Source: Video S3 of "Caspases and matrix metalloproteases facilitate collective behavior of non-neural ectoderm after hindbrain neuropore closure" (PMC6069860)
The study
The authors film living mouse embryos, dissected at 8.5 days post-coitum and cultured outside the uterus, around the mid-hindbrain neuropore (MHNP), an opening in the neural tube, and follow cells around it with or without chemical inhibitors.

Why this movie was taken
It is the caspase-inhibitor condition, with Z-VAD-FMK (pan-caspase inhibitor, 200 µM) in the medium. H2B-EGFP marks all nuclei (grey). Views are dorsal, probably maximum projections of confocal stacks (4 µm z steps, 50-100 slices), taken every 4 min according to the methods. Two panels, each with its own clock from 0 min; they appear to be two treated embryos, but the caption does not say so. The left recording stops earlier and its panel goes black; the right runs to 808 min. Drift was corrected by image registration, so image edges may shift or tilt. Scale bar probably 50 µm (as in the related figure; not stated for the movie).

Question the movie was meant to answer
With caspases inhibited, what happens to the neuropore over time, and how do the cells around it move, if at all?

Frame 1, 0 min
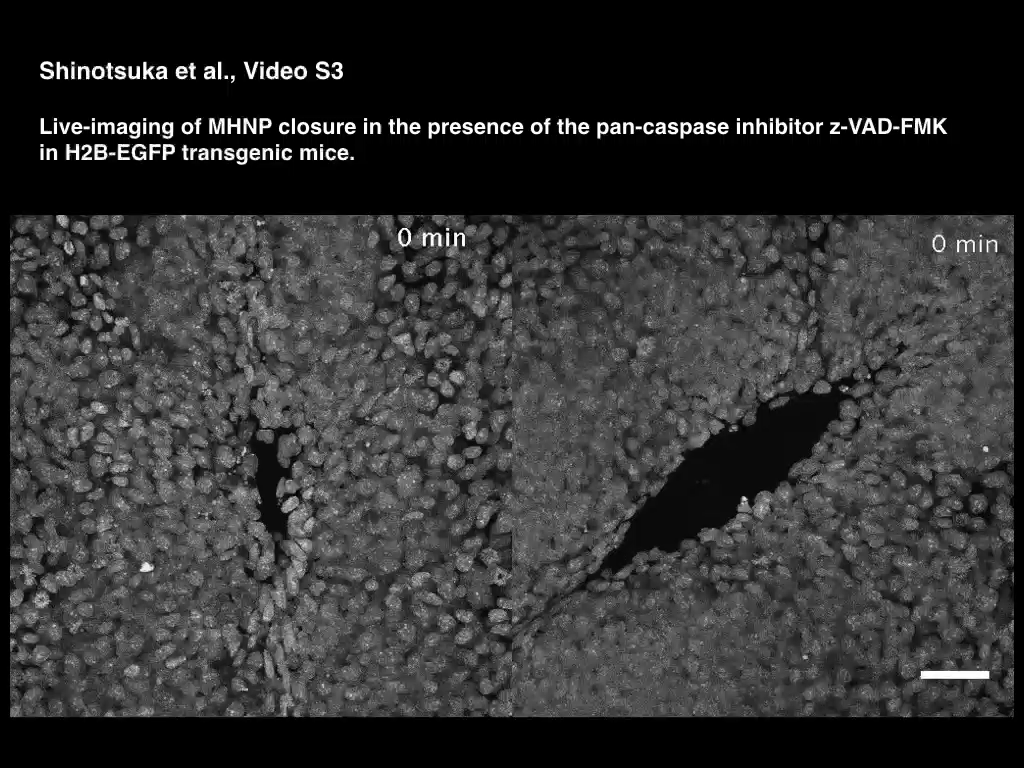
The mid-hindbrain neuropore is one of the last gaps in the cranial neural tube. Its rim is a junction between two epithelia: the thick, crowded neuroepithelium and the thin surface ectoderm. From other work on this region, surface ectoderm cells make the first contacts, and a thin two-layered roof spreads over a fluid-filled space while the lateral neural walls stay more than 100 µm apart; a tense actomyosin cable around the rim and directed cell movement both help to close it [PMC8126771]. Many cells near this boundary die by apoptosis, and mouse embryos lacking Apaf1 or caspase-3 often fail to close the cranial tube. Z-VAD-FMK blocks caspases, so the experiment asks whether closure and rim-cell movement need that activity.

Both neuropores are open but apparently at different stages. One is a narrow slit, with elongated nuclei aligned along the midline beyond its ends, suggesting a seam already formed there. The other is a far wider spindle, roughly 220 by 60 µm if the bar is 50 µm. Its rim carries mostly rounded nuclei along the sides and thinner, stretched ones toward one tapering corner, where cells are probably drawn along the margin. H2B-EGFP shows only chromatin, so tissue identity is inferred. A few compact bright bodies at the rim could be dying cells or debris; one frame cannot tell, nor show movement.

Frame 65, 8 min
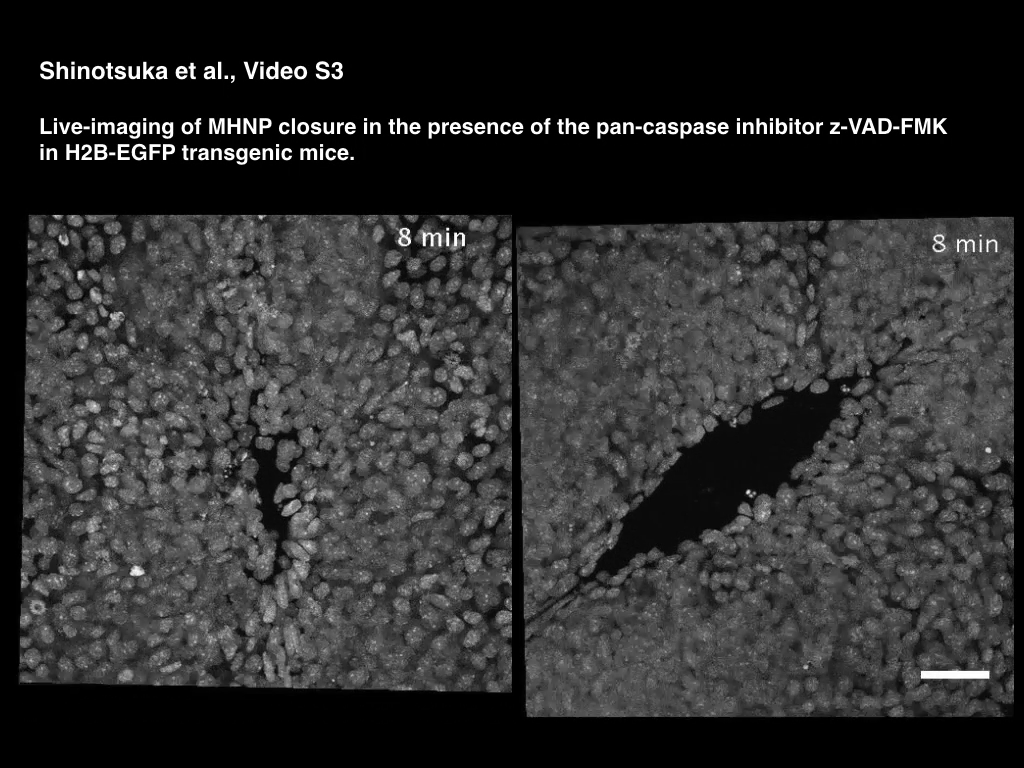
The large neuropore has not begun to close; if anything it opens slightly, its area growing by roughly a tenth in these 8 min, about two imaging intervals. Its scalloped row of rounded rim nuclei and the stretched ones at its corners are mostly the same cells as before. The tissue may be relaxing after mounting, or the inward pull may not yet outweigh the tension that holds the rims apart; neither says anything yet about the caspase block. At the narrow slit, rim nuclei change their relative positions and bulge into the gap, so its outline becomes more irregular and its area falls by about a tenth. This may be rim cells shuffling locally, but a small tilt or focus shift could produce much of it.

The compact bright body at the large pore's rim now appears as a small cluster of spots. It could be a dying cell breaking up or loose debris turning, so it does not test how well Z-VAD-FMK works. Elsewhere, a few spiky, rosette-like nuclei look like prometaphase chromatin, suggesting that the surrounding cells are still cycling under the inhibitor.

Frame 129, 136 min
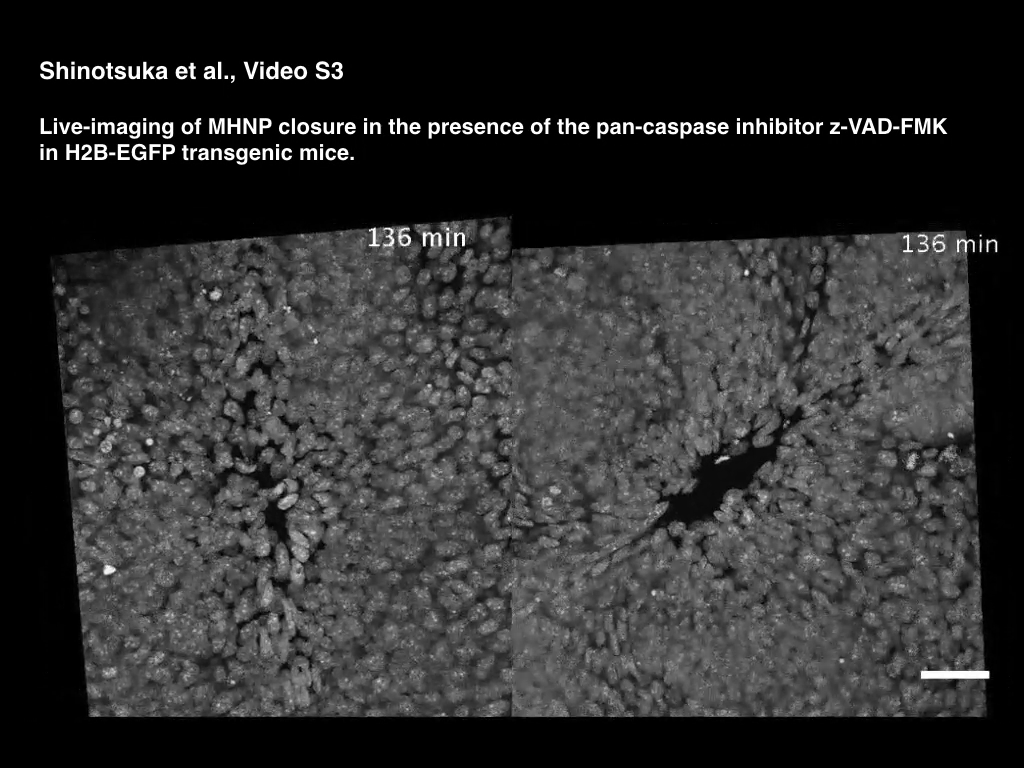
The large neuropore is closing under Z-VAD-FMK. It widens a little more until about 20 min; then its rims approach from the sides while its corners advance inward. The opening goes from roughly 220 to 100 µm long (if the bar is 50 µm), its width falls by two fifths or more, and it loses nearly four fifths of its area. The later loss is progressive, which fits sustained closure rather than one sudden collapse.

Behind the retreating corners, nuclei line up along the new midline. Rim nuclei, especially along one side, go from mostly rounded to elongated and tilted toward the gap or its corners. This suggests that cells stretch and reorient as the seam zips, probably under actomyosin tension with protrusions bridging the corners, neither of which H2B-EGFP can show. The slit also shortens, and nuclei crowd into it, leaving a small irregular gap. Some narrowing there was therefore real.

Nuclei also condense despite the inhibitor. One rim nucleus of the large pore thins and brightens from about 60 min, either flattening or dying. In tissue flanking the slit, several small compact bright bodies appear by about 40 min, and a larger nucleus rounds up and brightens by about 100 min; these look like dying cells away from the rim. Closure can evidently progress in this drug, but its speed relative to normal and the completeness of caspase block remain untested here.

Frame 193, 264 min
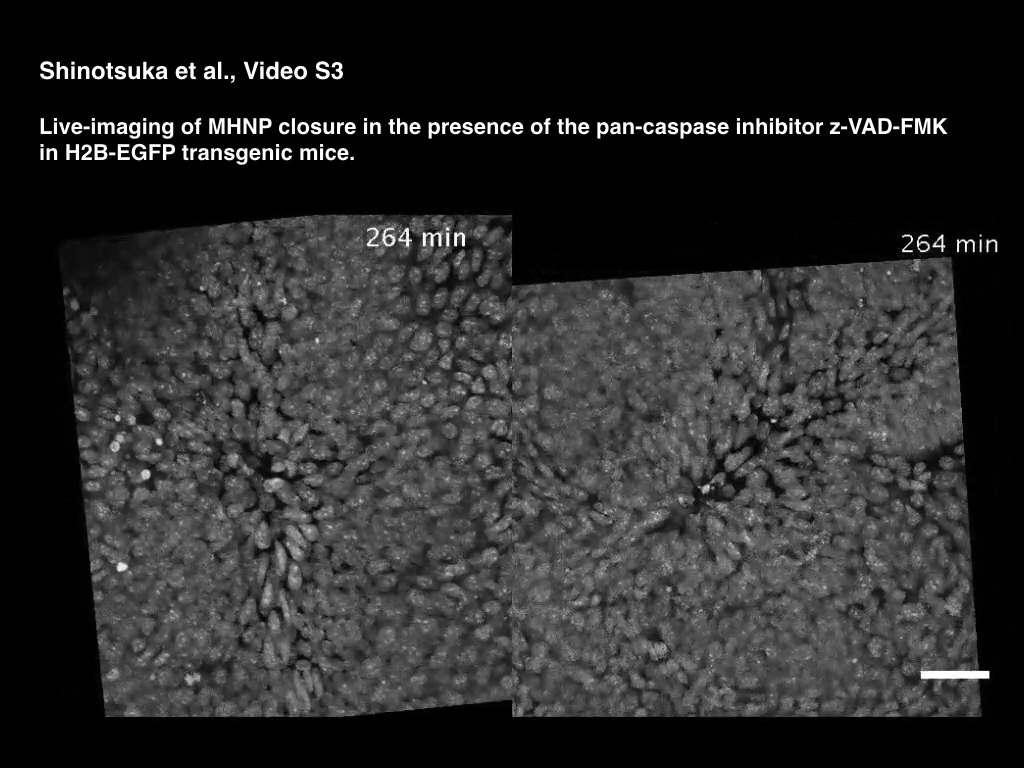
The large neuropore's rims meet in this interval, so near-complete apposition is possible in Z-VAD-FMK. They narrow the opening steadily until about 200 min. By about 224 min, nuclei from both sides bridge it, leaving small dark pockets that change more slowly. Those pockets could be true holes or unlabelled cytoplasm, so nuclei alone cannot prove epithelial fusion.

Flanking nuclei elongate and point toward the last gap, roughly across the seam, especially on the side whose rim nuclei were rounder before. Their cells are probably being drawn inward by rim tension or by crawling into the gap. The narrow slit follows the same course to a small crevice, with nuclei converging around it and long ones aligned along the midline beyond.

The bright, thin rim nucleus stays at the closing edge and becomes a compact body with small spots beside it, which favours death over flattening. The condensed bodies in the slit's flank also stay where they formed, mostly without breaking up. Caspase block may be incomplete, or these deaths may be caspase-independent; either way, closure continues around them.

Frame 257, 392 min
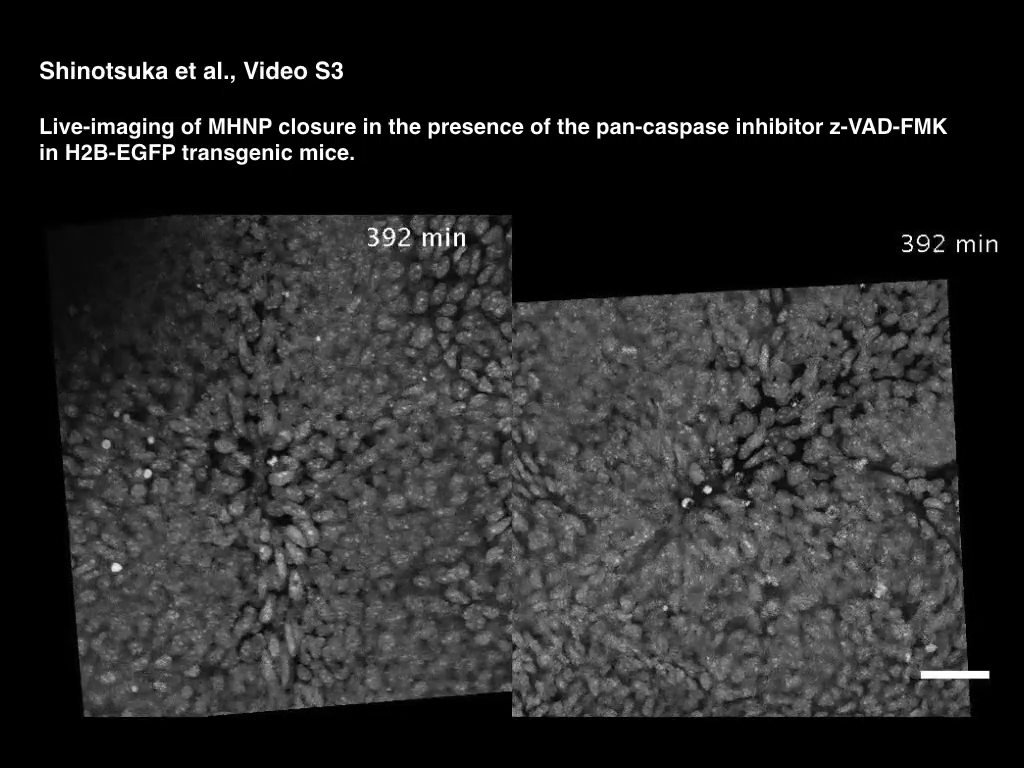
Both neuropores have moved from closing to remodelling at the midline. The former slit loses its central crevice by about 330 min as nuclei fill in around it. Along the larger pore's seam, the dark pockets change shape and persist between nuclei, but no wide opening returns, so the rims stay together for over two hours in Z-VAD-FMK.

The remodelling is uneven along the larger seam. Where it closed earlier, nuclei look shorter and less ordered, and several lie along its length, so cells there have probably relaxed and begun to rearrange along the midline. Around the last spot to close, nuclei on both sides still point inward as strongly as at 264 min. Cells there may remain under tension, although nuclei cannot report it directly.

The earlier compact body remains at the seam. A second appears beside it between about 304 and 328 min and later looks crescent-shaped, and another forms at the slit's midline by about 360-368 min. Small bright fragments scatter beside the larger seam from about 350 min. They suggest condensed and fragmenting nuclei, so caspase block may be incomplete, or the deaths caspase-independent. The persistence of the compact bodies suggests slow clearance.

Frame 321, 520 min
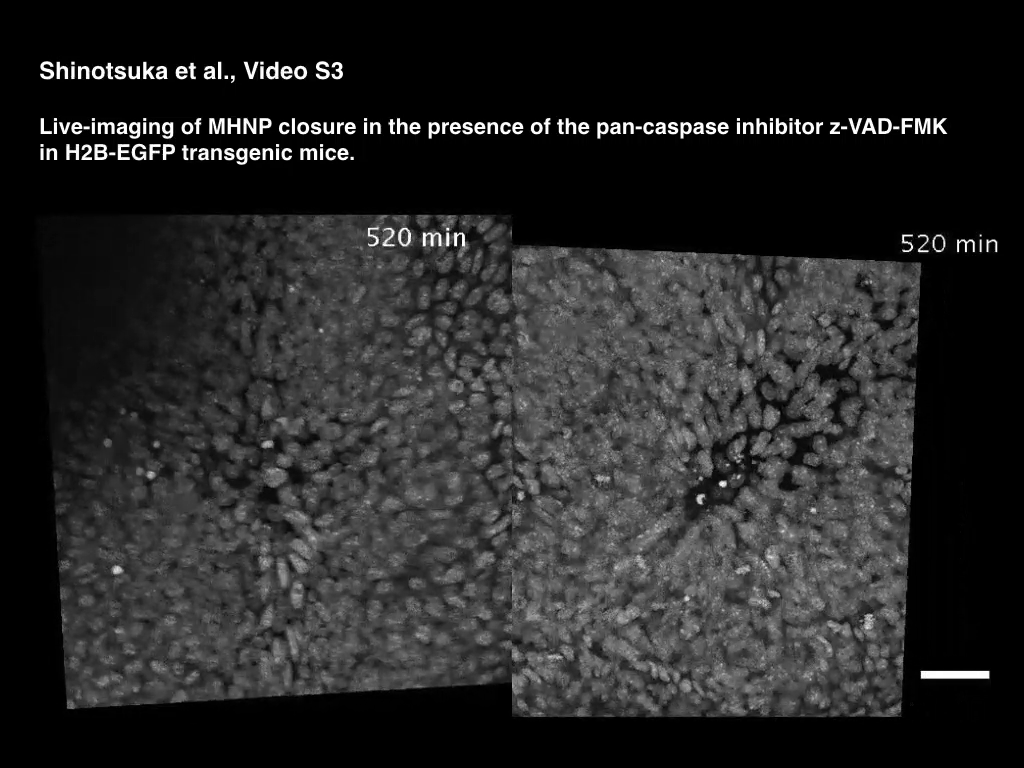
The joined rims stay together in Z-VAD-FMK while cells keep rearranging at the midline. Along the larger seam, several long, slender nuclei that still lie across or along the gaps at about 416-432 min give way to plumper ovals by 520 min, which supports cells relaxing there after closure. Nuclei close to the dark pocket around the compact bodies still tend to point toward it, so any relaxation is local. That pocket becomes somewhat broader from about 456 min, but no wide opening returns. Nuclei have probably moved aside beneath a thin, unlabelled covering; a small local gap or a tilt of the tissue could look the same. A dim, rounded nucleus is visible at its edge by about 510-520 min, perhaps a deeper cell.

A cluster of small bright spots becomes prominent beside the two older bodies by about 430-456 min and persists. It resembles a fragmented nucleus, so some death apparently continues, although debris drifting into view is possible. The older bodies remain too, consistent with slow clearance.

At the slit, nuclei shift around small residual pockets while the long midline nuclei beyond keep their alignment. Bright plates, some paired, appear briefly in tissue flanking the larger seam, so cells there are still dividing.

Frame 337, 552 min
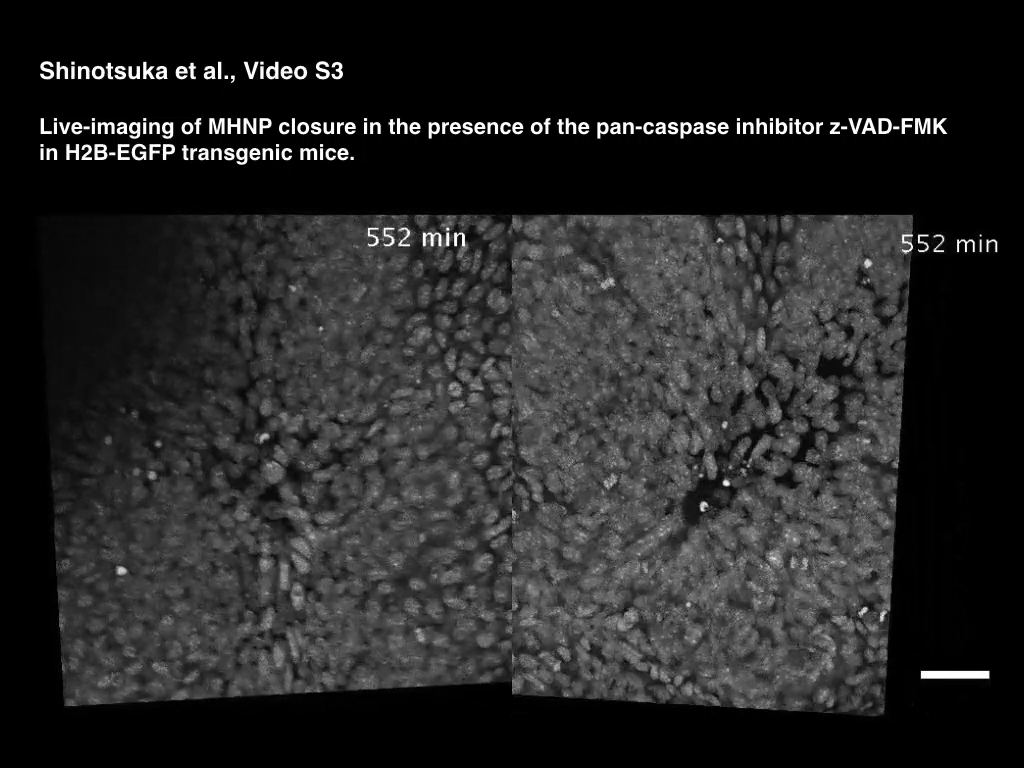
The joined rims still hold in Z-VAD-FMK, but nuclei along the larger seam keep separating into small groups. The dark pocket around the old compact bodies rounds out by about 536 min, with one dim nucleus inside it, and pockets farther along the seam become more distinct. Most nuclei between them look short or oval. Cells are probably still rearranging beneath or around unlabelled tissue. Small local gaps remain possible, but nuclei alone are no evidence of reopening.

One small bright body crosses the seam on a steady course, covering about 90 µm (if the bar is 50 µm) between 520 and 552 min, close to 3 µm per min, and it looks stretched along its path at about 536 min. That speed and persistence are too great for a settled epithelial nucleus and favour a migrating cell over drifting debris, perhaps a phagocyte carrying a fragment or a small cell with condensed chromatin. The two compact bodies it passes stay where they are, again suggesting slow clearance.

Bright chromatin plates, including a paired set, show flanking cells still dividing. The former slit changes little.

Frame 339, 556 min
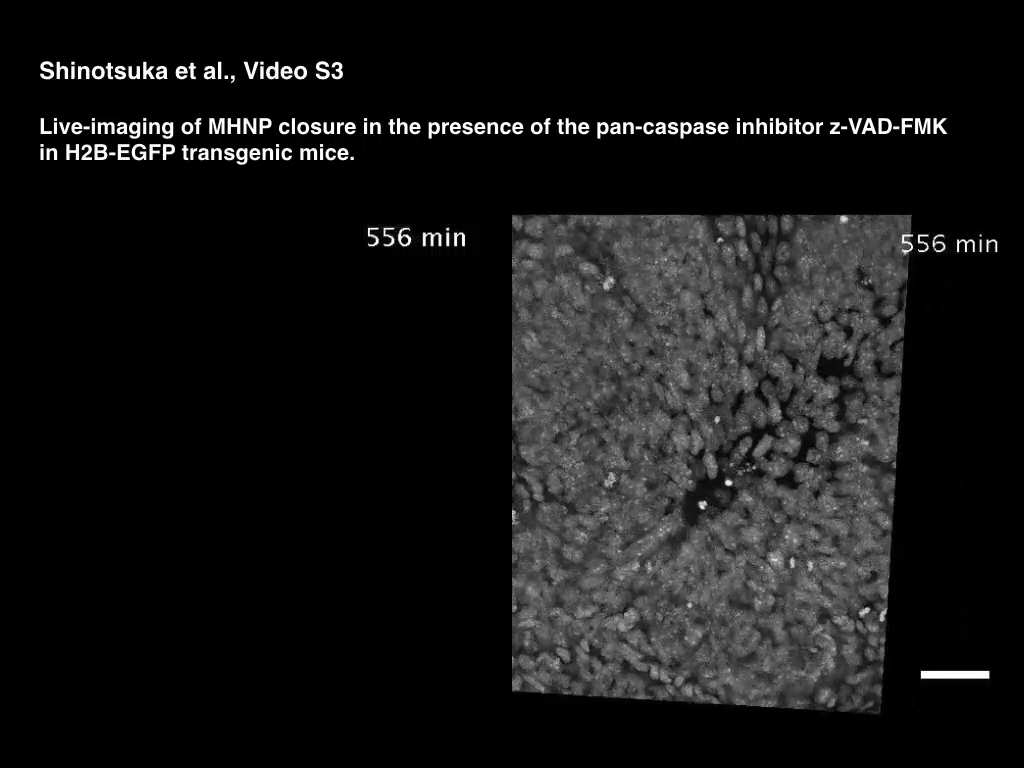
One embryo's record ends here: its panel goes black because the recording stopped, not because the tissue changed. In its last view, the former slit was still drawn together in Z-VAD-FMK, with small pockets between nuclei and long nuclei aligned along the midline beyond, so its later fate is unknown.

In the other embryo, the rims remain joined and the seam's pockets barely change, as expected over one 4-min interval. Beside the seam, a cell appears to be in anaphase: its paired chromatin plates move from roughly 9 to 13 µm apart (if the bar is 50 µm). That supports the earlier reading that flanking cells still divide under the inhibitor.

The small bright body that crossed the seam moves on by about 7 µm in the same direction, as a migrating cell would. The two compact bodies in the pocket stay put, again suggesting slow clearance.

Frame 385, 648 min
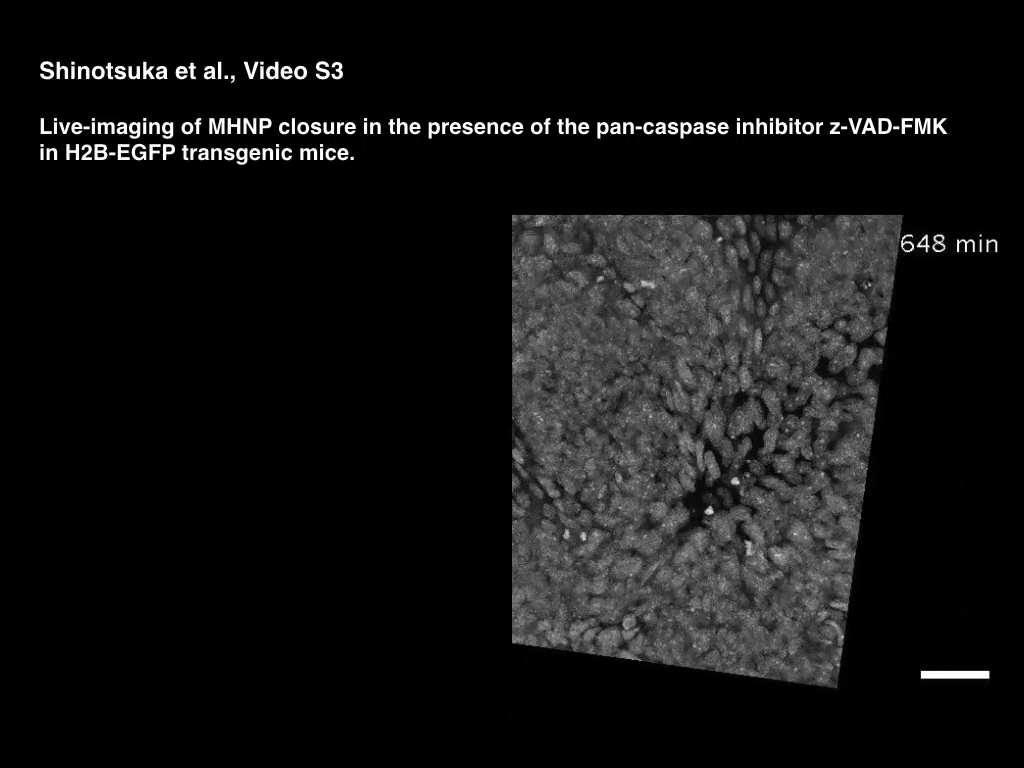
The rims stay together in Z-VAD-FMK, but the tissue around the residual pocket is reorganising. The pocket broadens until about 616 min, then shrinks slightly as nuclei move around its edge. Long nuclei on several sides point toward it, making the radial fan easy to see by 648 min. This orientation has been there since the rims met, so it does not show that pulling has restarted; cells around the spot that closed last may simply have stayed under tension or keep crawling inward.

The dim nucleus already inside the pocket is joined by one or two others between about 632 and 648 min, so the pocket looks less empty. Cells may be moving in, or deeper or covering cells may have come into view; this does not settle whether the epithelium is sealed.

The two compact bodies persist while the smaller fragments beside them become less evident, perhaps through dispersal or clearance. In flanking tissue, one compact chromatin plate at about 632 min becomes a pair roughly 12 µm apart by 648 min (if the bar is 50 µm), fitting anaphase, so division continues under the inhibitor.

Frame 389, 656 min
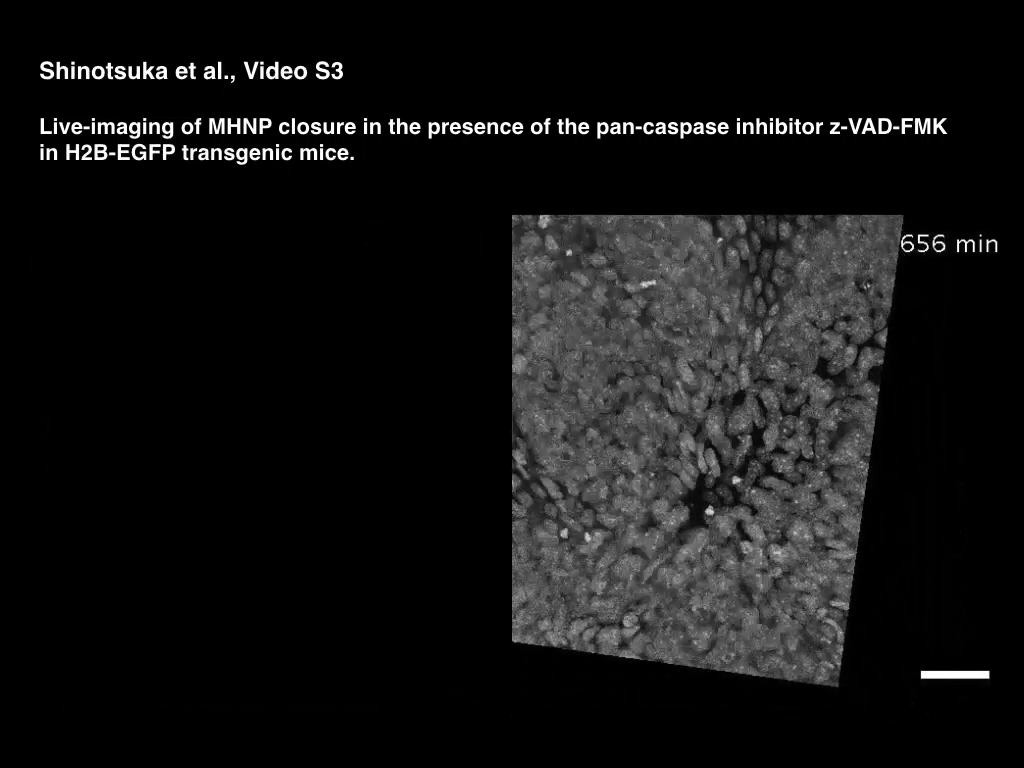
The tissue holds its arrangement in Z-VAD-FMK over these two imaging intervals: the rims stay together, long nuclei still point toward the residual pocket, and dim nuclei still lie inside it. Much of the tissue on one side of the seam darkens at 652 min and returns by 656 min, too fast for cell loss and regrowth, so the embryo probably shifted briefly out of the imaged depth.

That shift hints at layering. At 652 min both compact bodies disappear while the dim nuclei in the pocket remain, so the two probably lie at different depths, with the bodies nearer the surface. This favours deeper cells having come into view over cells filling the gap, but does not show whether a covering epithelium is sealed.

The anaphase pair noted at 648 min moves from about 12 to 17 µm apart (if the bar is 50 µm), fitting late anaphase or telophase. Another flanking cell keeps a compact, metaphase-like plate, so division continues under the inhibitor.

